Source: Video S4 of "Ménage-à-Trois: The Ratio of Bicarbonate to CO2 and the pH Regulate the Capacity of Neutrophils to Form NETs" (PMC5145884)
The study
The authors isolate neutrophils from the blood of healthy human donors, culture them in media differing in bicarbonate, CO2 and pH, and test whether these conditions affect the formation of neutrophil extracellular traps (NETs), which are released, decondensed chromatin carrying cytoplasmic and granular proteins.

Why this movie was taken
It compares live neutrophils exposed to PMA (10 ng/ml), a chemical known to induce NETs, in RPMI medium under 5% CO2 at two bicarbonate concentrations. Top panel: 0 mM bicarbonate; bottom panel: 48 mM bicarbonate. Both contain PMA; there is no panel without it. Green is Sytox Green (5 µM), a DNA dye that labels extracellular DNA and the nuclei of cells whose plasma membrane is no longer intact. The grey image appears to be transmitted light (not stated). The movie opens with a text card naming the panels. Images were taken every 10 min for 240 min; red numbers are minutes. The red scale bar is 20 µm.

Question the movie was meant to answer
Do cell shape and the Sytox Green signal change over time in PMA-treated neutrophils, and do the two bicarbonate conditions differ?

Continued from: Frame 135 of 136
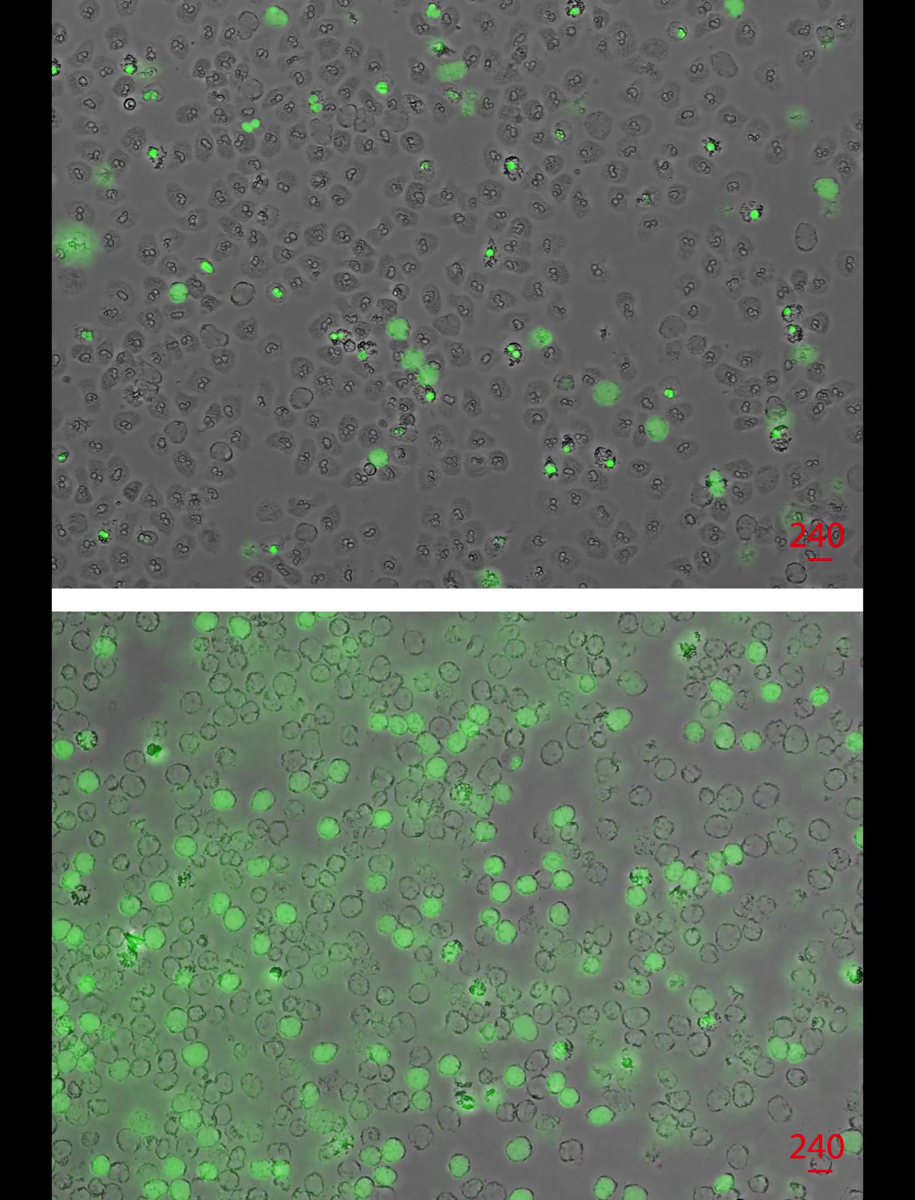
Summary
PMA, known to activate protein kinase C and the neutrophil oxidase, can drive chromatin decondensation, then membrane rupture and DNA release. Sytox Green reports only membrane failure and exposed DNA.

At 0 min, most cells in both media exclude the dye. At 48 mM bicarbonate, an early minority of about 60 cells is positive by 60 min. Between about 70 and 90 min, most other cells lose their nuclear lobes and become smooth and round. They rupture from 90 min, fastest between about 110 and 140 min, with DNA already filling much of the cell. Sytox-positive haze then spreads between neighbours as early discs fade; many cells opening after about 140 min keep sharp discs. By 200-210 min almost no intact cells remain.

Without bicarbonate, refractile cells flatten within about 20 min, and nuclei appear as small, rounded lobes. Most cells remain flat and dye-excluding at 240 min. A few become smooth, then admit dye from about 190 min with swollen DNA. Most other late positives keep compact DNA, suggesting different deaths.

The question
The movie clearly shows that shape and Sytox Green signal change over time and differ between conditions. At 48 mM, cells round up, lose their lobes and lyse en masse (frames 80, 95, 104, 113), reaching a plateau by frame 131. Without bicarbonate, most remain flat, lobed and unstained through frame 135.

It only partly answers whether NETs differ. Decondensation before rupture and spreading haze favour more NET release at 48 mM, but strands are not clear and NET proteins are unlabelled. The companion movie without PMA suggests what PMA adds: at 48 mM the early minority is nearly as large (about 50 cells at 60 min) and many cells become positive by 240 min, but many stay intact and no haze forms; without bicarbonate, compact positive nuclei are at least as common. Each condition is a single field, and the two movies may differ in donor. pH and bicarbonate stay linked here. In other work, raising pH with either bicarbonate or Tris increases NETosis (PMC5816902) and acidity suppresses PMA-induced NETs in HEPES as well as bicarbonate buffer (PMC5329032), so pH probably contributes.

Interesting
1. Without bicarbonate, nuclear lobes sharpen into small, rounded bodies between 60 and 140 min, yet rarely swell. The program may stall before decondensation, or thin cells may simply show lobes better. The appearance is clear; the stall is uncertain. Restore bicarbonate or pH separately at 180 min, while imaging a permeant DNA dye, oxidants and elastase.

2. At 48 mM, cells opening at 90-130 min typically lose half or more of their disc brightness within about 30 min, but many opening after 140 min hold theirs for an hour or more. Shorter observation alone does not explain this, and without PMA most discs also persist. Late cells may process chromatin less completely, keep stronger remnants, or die by another route. The timing difference is clear, its cause is not. Label membrane, lamin and histones in cells tracked from rupture, and test DNase and gentle flow.

3. Coarse, dark-granular cells without bicarbonate admit dye mainly between 110 and 170 min, with compact DNA. They may be eosinophils or damaged neutrophils; I am moderately sure they are a distinct group. Stain for Siglec-8 and eosinophil peroxidase, or repeat with eosinophil-depleted preparations.

